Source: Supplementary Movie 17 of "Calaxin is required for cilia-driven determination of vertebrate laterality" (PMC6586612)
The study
Calaxin, encoded by efcab1, is a calcium-binding protein associated with the dynein motors of cilia and flagella. The authors knock the gene out in mice and in zebrafish and examine the structure and movement of cilia and the left-right layout of the body.

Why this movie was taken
It is the wild-type reference for the zebrafish work; to judge from the order in the text, the next two movies show the knockout and the mRNA-injected knockout. It films cilia of Kupffer's vesicle, a structure whose cilia-driven flow helps set the left-right axis. Embryos were selected at 12 hpf, embedded in agarose and filmed live in bright field at 1000 frames per second. There is no fluorescent marker; grey levels are transmitted light. One square panel sits between black side bars. The white line is a scale bar, its length not given here. No clock is printed, and the playback speed is not stated.

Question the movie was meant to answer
How do Kupffer's vesicle cilia move in a wild-type embryo, by what path and how regularly?

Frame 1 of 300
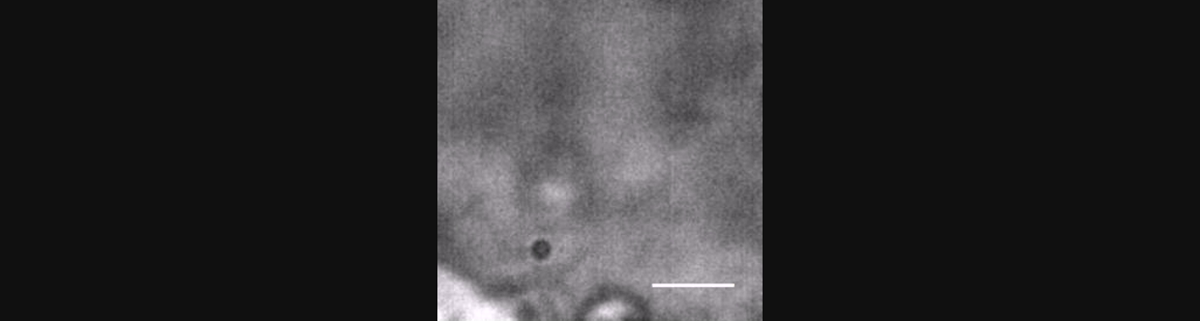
Kupffer's vesicle is a small, transient, fluid-filled sac at the tail end of the zebrafish embryo. The epithelial cells lining it each typically extend one motile cilium into the lumen. From other work, outer-arm dyneins pull neighbouring microtubule doublets past one another, and the axoneme converts that sliding into bending that carries the cilium round in a tilted rotation. Together the cilia drive a directional, roughly circular flow, stronger on one side, which lining cells sense and turn into left-sided gene expression, biasing heart and gut placement. Calaxin binds calcium and associates with these dyneins, so its loss could alter the path or regularity of the beat. This wild-type embryo sets the standard for comparison, and 1000 frames per second should sample each beat many times, since these cilia usually turn at tens of hertz.

At this instant no cilium can be traced with confidence: a sub-micrometre shaft gives little contrast in transmitted light, and tissue above and below blurs the view. The compact dark ring with a faint halo is probably dust in the light path and not part of the embryo, since the same ring, with its fainter companions, recurs in the next two movies of the set. The strongly refractile rounded edges nearby may be yolk or cell borders. The soft bright patch beside the ring remains unidentified. One frame cannot show beating; motion must reveal the cilia.

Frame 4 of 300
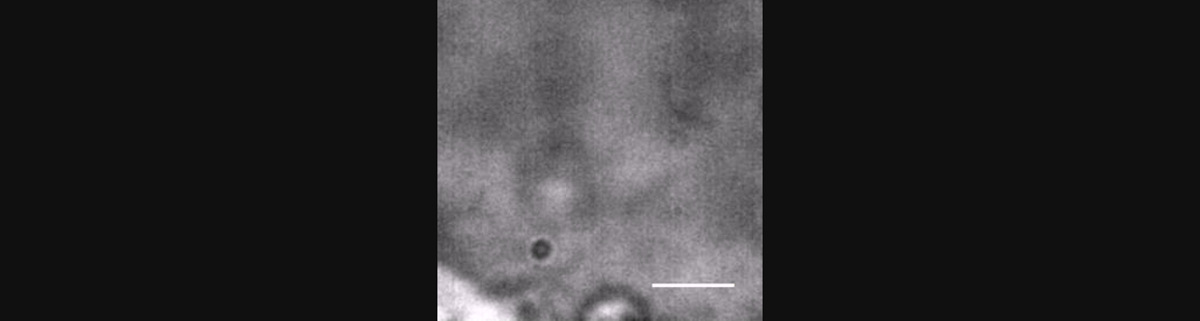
The tissue around the vesicle holds still over these three steps, apart from a tremor of less than a hundredth of the scale bar, and no cilium can yet be followed through a stroke. The soft bright patch and the refractile edges keep their places, so the embryo is well held in the agarose and later movement against this background can be credited to the cilia. The dark ring cannot serve as a landmark for this if it is dust in the optics.

One place is worth watching: a thin dark hooked streak, well away from the bright patch, bends a little more upright at the end nearer the patch from frame to frame. It is probably a cilium lying across the focal plane, though the change is close to the noise. A fainter wavy line beside the bright patch, on the side away from this streak, also changes and could be a second cilium.

So little movement need not mean inactive cilia. If each movie frame is one camera exposure, only about 3 ms have passed, and a cilium turning at 30 to 40 Hz, typical of this organ in other studies (PMC5383854), would cover roughly a tenth of its cycle.

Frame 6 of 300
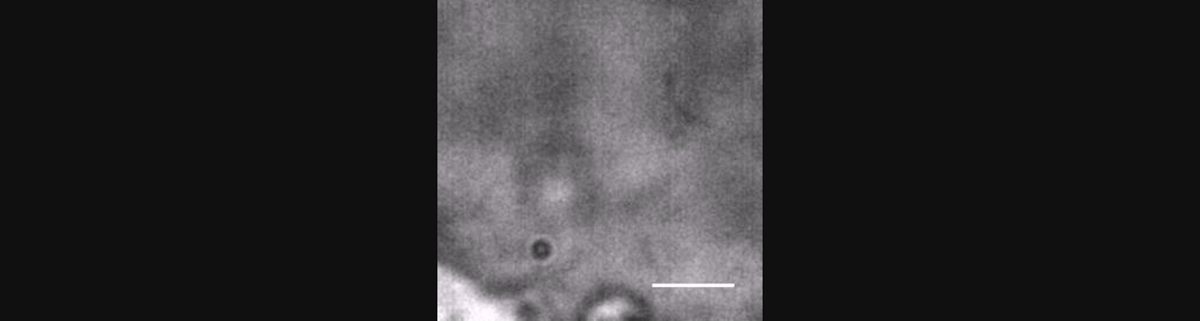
The streak flagged earlier is now a stronger candidate for a beating cilium. From frame 4 to frame 6 it goes from a hook with a sideways tail to a more upright, gently curved line, while the refractile edges stay put. Two other thin lines change as well: a short oblique one beside the bright patch, on the side away from the first, and a straighter one near the scale bar. Each changes its own way against still tissue, which argues against embryo drift or a focus shift and suggests several cilia in view.

A rotating cilium would probably look like this: as dynein-driven sliding bends the axoneme around its tilted path, different lengths of the shaft pass through the thin focal plane, so it seems to straighten and swing. If each frame is 1 ms, a cilium at about 30 Hz would turn only some 20 degrees here, which fits a modest change. But the contrast is still low, the base and tip cannot be told apart, and flicker is not excluded. Direction and regularity need a repeat of the same shapes over a full cycle.

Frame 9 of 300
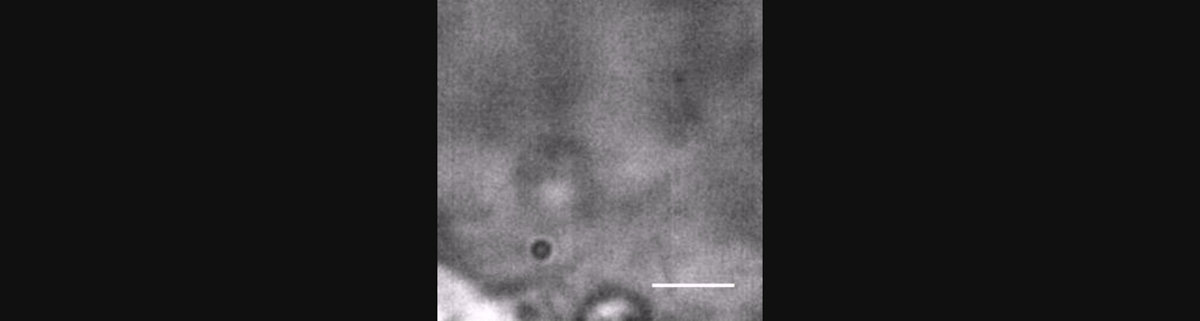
The candidate cilium is probably tilting toward the optical axis. Its upright curved line of frame 6 keeps its dark end but loses its tail step by step, and by frame 9 it is a small dark dot with only a faint short tail, while the tissue edges stay fixed. A shaft carried round a tilted path would do this: when it lies in the plane it shows as a line, and when it tilts steeply only the short segment crossing the plane stays dark. If each frame is 1 ms, three frames at about 30 Hz would be some 30 degrees of rotation, enough for such a change. A tumbling particle could look similar, and no shape has yet recurred.

The thin line beside the bright patch lengthens toward the patch over the same frames, and the straight line near the scale bar persists. Both are probably further cilia, seen more from the side. The shading over the bright patch itself changes little more than flicker.

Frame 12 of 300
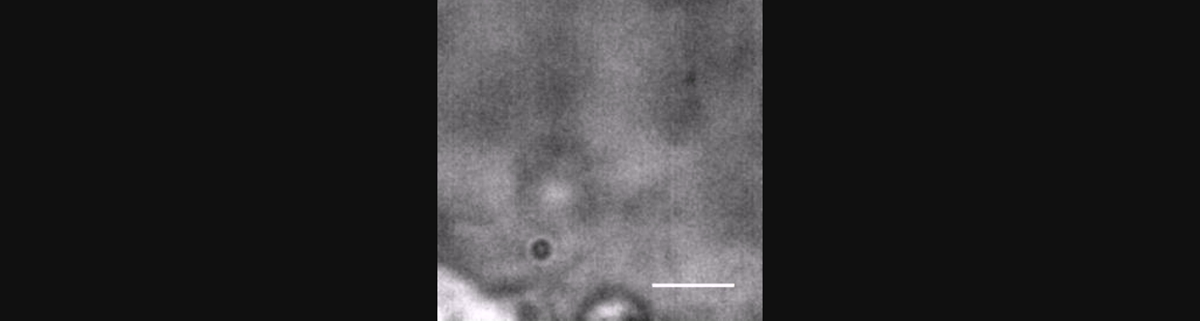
The candidate cilium now shows directed movement: its dark dot shifts away from the bright patch in every frame from 9 to 12, by about a seventh of the scale bar in total, while the tissue edges stay put. The blurred smudge beside it hardly moves, so the dot is probably the short piece of shaft crossing the focal plane, carried round as dynein-driven bending sweeps the axoneme.

This weakens the drifting-particle explanation. If the bar is 5 µm, as in later Kupffer's vesicle movies from this group (PMC6008050, PMC10139691), and each frame is 1 ms, the dot travels roughly 0.2 µm per ms. That is below the 0.5 µm per ms estimated for the tip of a 5 µm cilium at 30 Hz (PMC4980428), as a segment short of the tip would be, and some twenty times faster than the roughly 11 µm per second of beads carried by the flow (PMC5383854). The bar length remains an assumption, and no cycle has closed, so regularity and rotation sense remain open.

The shaft beside the bright patch has become an S-shaped line, and the line near the scale bar is still there. Two more cilia are probably bending in the same field.

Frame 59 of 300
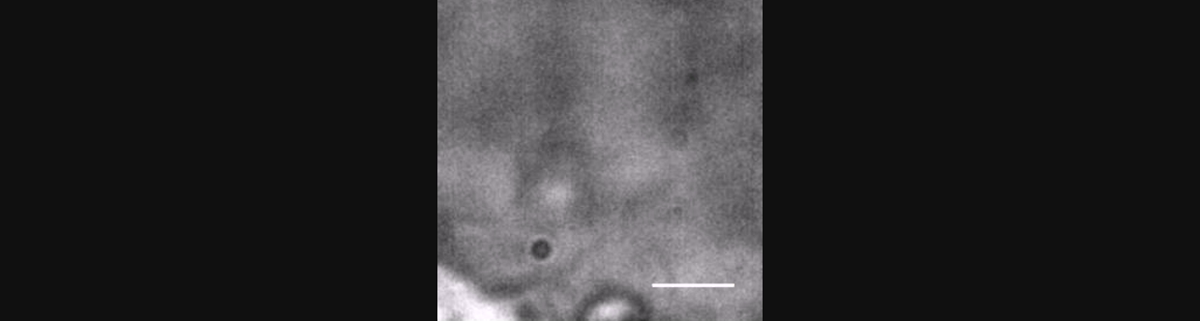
The cilium repeats its stroke, which makes the candidate convincing. Its dark dot sweeps away from the bright patch near frame 36 and again from frame 52 to 59, crossing the middle of its arc about every 23 frames: one turn, or roughly 43 Hz at 1 ms per frame. By frame 59 it is almost exactly where it was at frame 12, two turns earlier, while the tissue edges have not moved. A drifting or tumbling particle would not retrace the same track, but a shaft anchored in a lining cell and driven by dyneins would. The sweep from frame 52 covers nearly a third of the scale bar in seven frames, close to the earlier speed.

The dot never crosses back along this arc. Between sweeps, around frames 46 to 48, the shaft lies as a faint sideways streak and then a long hook on the side nearer the refractile edges. The return is therefore in view there, as a rotating shaft predicts and a flat beat along one line does not.

Other cilia beat too. Beside the bright patch a side-on shaft has the same S shape at frames 12, 35 and 59, so it repeats at nearly the same rate, and the oblique line near the scale bar is seen again at frames 35 and 59.

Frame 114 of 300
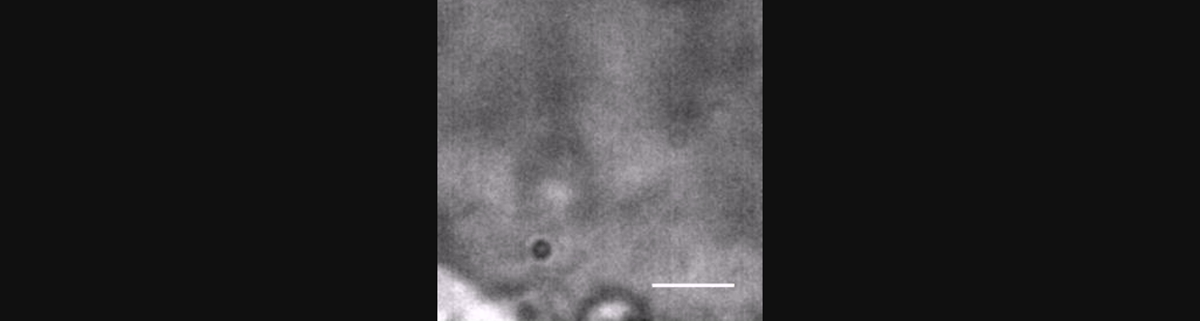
The cilium is still beating with the same timing. Its dark dot crosses the middle of its arc near frames 60, 83 and 106, again about 23 frames apart, as expected if its dyneins keep switching on and off around the axoneme in a steady rhythm.

The path is curved. From frame 103 to 109 the dot moves mainly sideways, away from the bright patch. By frame 111 its sideways travel has almost stopped and it bends toward the refractile edges. By frames 113 to 114 it is drawn out into a short sideways streak: the shaft no longer points along the optical axis but lies over into the plane. This is a rotating shaft and not a flat stroke, clockwise in this view, though the viewing side is unknown. In models of this organ, cilia turn clockwise when seen from tip to base (PMC4980428).

The cilium beside the bright patch keeps pace, with the same S shape at frame 105 as at frame 59. The one near the scale bar swings from a long oblique line at frame 105 to a short upright mark at frame 114. Its different shape probably means that its axis is tilted differently to the view.

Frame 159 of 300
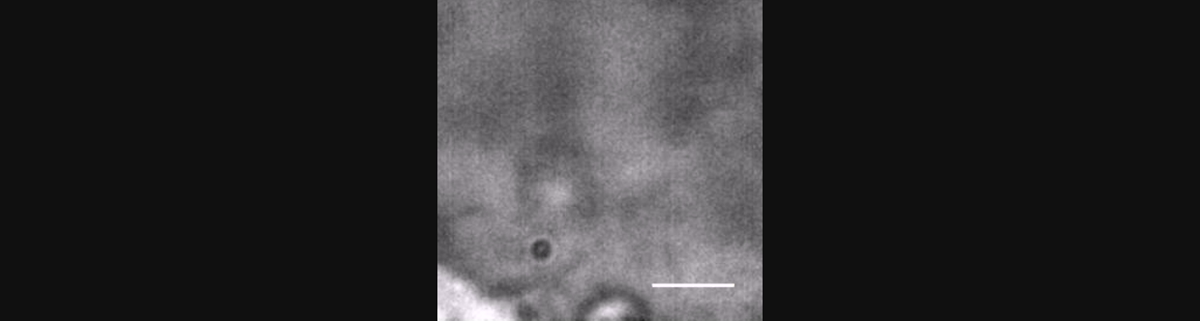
The cilium keeps its rhythm and retraces its path, with sweeps centred near frames 130 and 151, so its dyneins are probably bending the axoneme by the same amount on each turn about a fixed base. From frame 148 to 152 the dark dot again moves sideways, away from the bright patch. By frame 156 it has curved toward the refractile edges, and at frames 158 to 159 it is a sideways streak on the far side of its loop. It had the same form at frames 113 to 114, about 45 frames or two turns earlier. The repeated curve strengthens the case for clockwise rotation in this view.

The tissue edges are unchanged. The cilium beside the bright patch shows its S shape again at frame 152, two turns after frame 105, and the oblique line near the scale bar is present at frames 152 to 159. Regularity is therefore not peculiar to one wild-type cilium, although this field is only part of the vesicle. Calaxin's contribution can only be judged against the knockout.

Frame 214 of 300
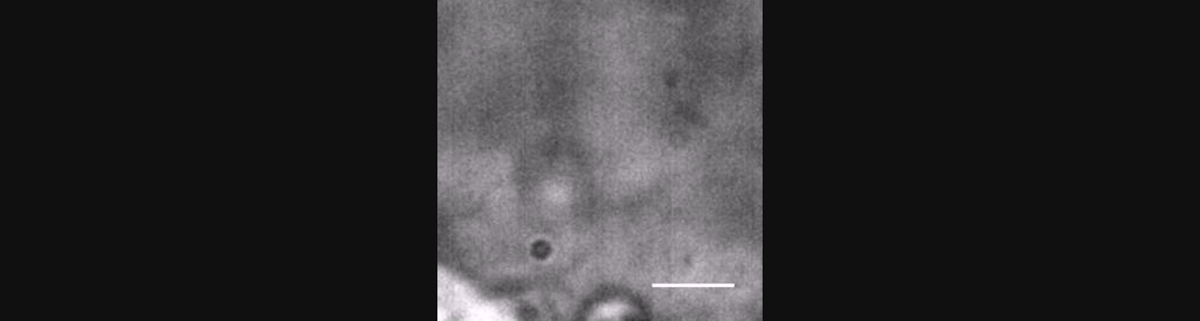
The cilium completes one turn in about 23 frames, roughly 43 Hz if each frame is 1 ms: its sweeps are centred near frames 174 and 197, and the next is starting at frame 214. The frames between sweeps show how it gets back. Its shaft is a sideways streak on the side away from the bright patch at frames 203 to 206, moving toward the refractile edges. By frames 210 to 212 it lies across the loop as a long hook, and by frame 214 the dark dot is back on the side nearer the patch, with a short tail. Dynein-driven bending therefore carries the shaft round without a pause, and the return is fainter because the shaft lies flatter, not because it has all left focus.

The cilium near the scale bar goes through its own stroke. An oblique line at frames 203 to 206 becomes a small dot by frame 214, the order it followed between frames 105 and 118. It turns a little more slowly, once in about 25 frames, so it is not locked to the first. The S-shaped cilium beside the bright patch also continues, and the tissue edges remain fixed.

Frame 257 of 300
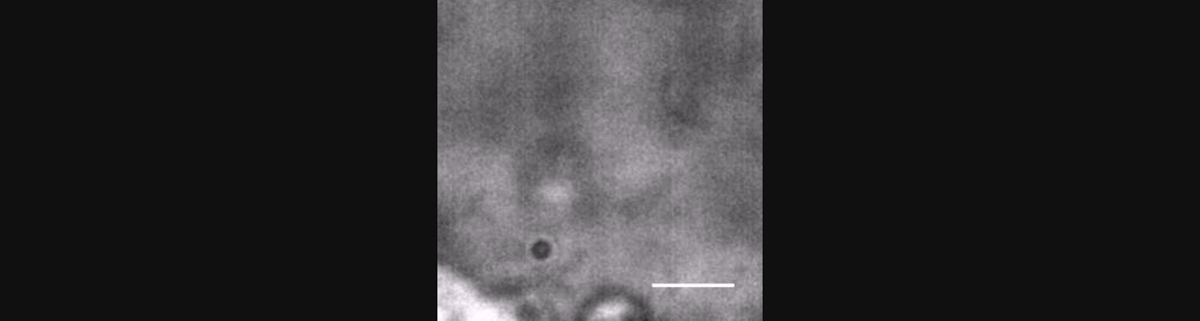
The cilium keeps turning at the same pace, with sweeps centred near frames 221 and 243. Its dark dot is at the far end of its sweep at frames 246 to 247, bends toward the refractile edges as a sideways streak by about frame 250, and fades around frame 253. By frames 256 to 257 the shaft is a faint upright curve on the side nearer the bright patch, much as in frame 6, just before a sweep. The 251 frames between these matching shapes fit eleven turns of about 23 frames, or roughly 43 Hz at 1 ms per frame.

The shaft gets back to the starting side as a low-contrast hook, as a tilted rotation predicts. Dynein activity is probably cycling steadily around the axoneme, although no dynein is visible here.

The tissue is unchanged. The cilium near the scale bar is an oblique line again at frames 253 to 257, about 50 frames or two of its slower turns after frame 203. The cilium beside the bright patch bends like a travelling wave, its crest moving from the end that swings least toward the end nearer the patch, so that the least mobile end is probably the base.

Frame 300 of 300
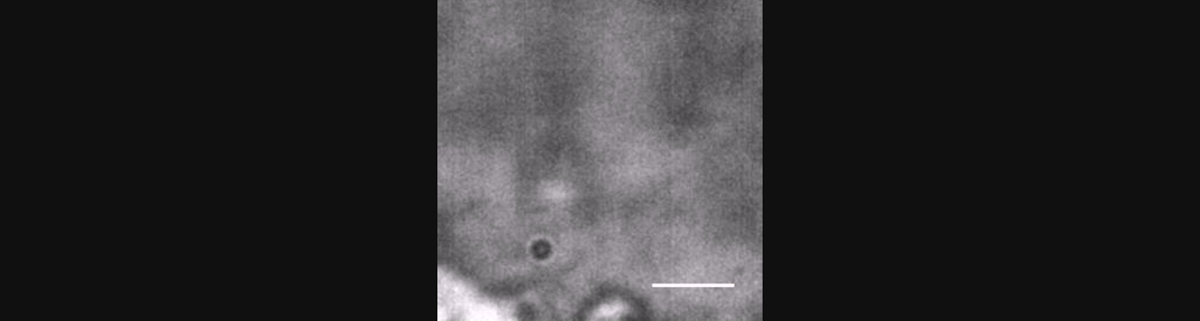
The cilium is still beating in the same rhythm and along the same curved path as the movie ends, so its dyneins probably keep repeating the same bending pattern around the axoneme. Its sweeps are centred near frames 266 and 289. From frame 289 to 293 its dark dot moves mainly sideways, away from the bright patch. Around frames 295 to 296 it turns toward the refractile edges, and by frame 300 it is a faint sideways streak. It was at the same place at frame 113 as at frame 297, about 184 frames or eight turns apart.

This supports steady clockwise rotation in this view, at roughly 43 Hz if each frame is 1 ms. The S-shaped cilium beside the bright patch still beats at almost the same rate, and the one near the scale bar at about 41 Hz. A fourth, partly in view at the corner opposite the scale bar, repeats at about 47 Hz. The movie therefore offers several regular wild-type cilia as a reference, each at its own rate, but does not show calaxin's role or the flow itself.

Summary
Lining cells of Kupffer's vesicle each typically extend a motile cilium. In other work, dyneins slide the microtubule doublets, bending turns sliding into tilted rotation, and the combined beat drives the flow that biases left-right gene expression. Here at least four cilia in a wild-type embryo beat throughout, while the tissue edges stay fixed apart from a tremor of under a hundredth of the scale bar. The clearest is seen partly end-on: its dark dot moves away from the bright patch (frames 9 to 12, 52 to 59), curves toward the refractile edges (frames 109 to 113, 295 to 297), and returns as a faint hook. A second beats side-on beside the bright patch, a third near the scale bar, and a fourth partly in view at the opposite corner.

The first cilium makes 13 passes, from about frame 13 to frame 289, or 23 frames per turn: roughly 43 Hz at 1 ms per frame. The others repeat at about 43, 41 and 47 Hz. The dark ring is probably dust in the optics. Dyneins and flow were not seen.

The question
The movie answers largely, for the cilia in view. Regularity is clear: intervals between passes of the first cilium average 23.0 frames with a standard deviation of 0.7, and all four keep one rate from start to end. The path of the first is a closed, curved loop, clockwise in this view: a dark dot on one side, a sideways streak at the far end, and a long hook on the way back. The viewing side is unknown. The second sends bends along its shaft, and the third swings in a V about a nearly fixed end, as a cone seen from the side would. Four cilia cannot represent the whole vesicle or other embryos. In the next movie, probably the knockout, the two clearest moving cilia lack a single repeat rate. In the one after, probably the rescue, two cilia beat regularly at about 38 and 44 Hz. This fits the slower or irregular rotation reported for calaxin mutants (PMC10139691), but single embryos are a small sample.

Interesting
First, neighbouring cilia keep different rates, about 41 to 47 Hz, so they are not all locked together, although the first two nearly match. Each axoneme may set its own pace, with fluid coupling too weak to entrain it. Confidence is high for the rates and low for the cause. Longer recordings at known spacings would test it.

Second, the side-on cilium is not a rigid rod: it forms an S, and its bends travel from the end that swings least toward the other. Its visible length is about 1.3 scale bars, or 6 to 7 µm if the bar is 5 µm, close to the wild-type mean of 6.4 µm (PMC5383854). That study links more helical beats to longer cilia. Confidence is moderate, since depth is not seen. A membrane-labelled cilium imaged quickly at several depths would decide.

Third, the first cilium is a compact dark dot for part of each turn and a faint long hook for the rest. Its shaft probably points along the optical axis in one phase and lies flat in the other, as a tilted rotation requires. Confidence is moderate, since focus contributes. Refocusing in small steps and reconstructing the tilt would test it.

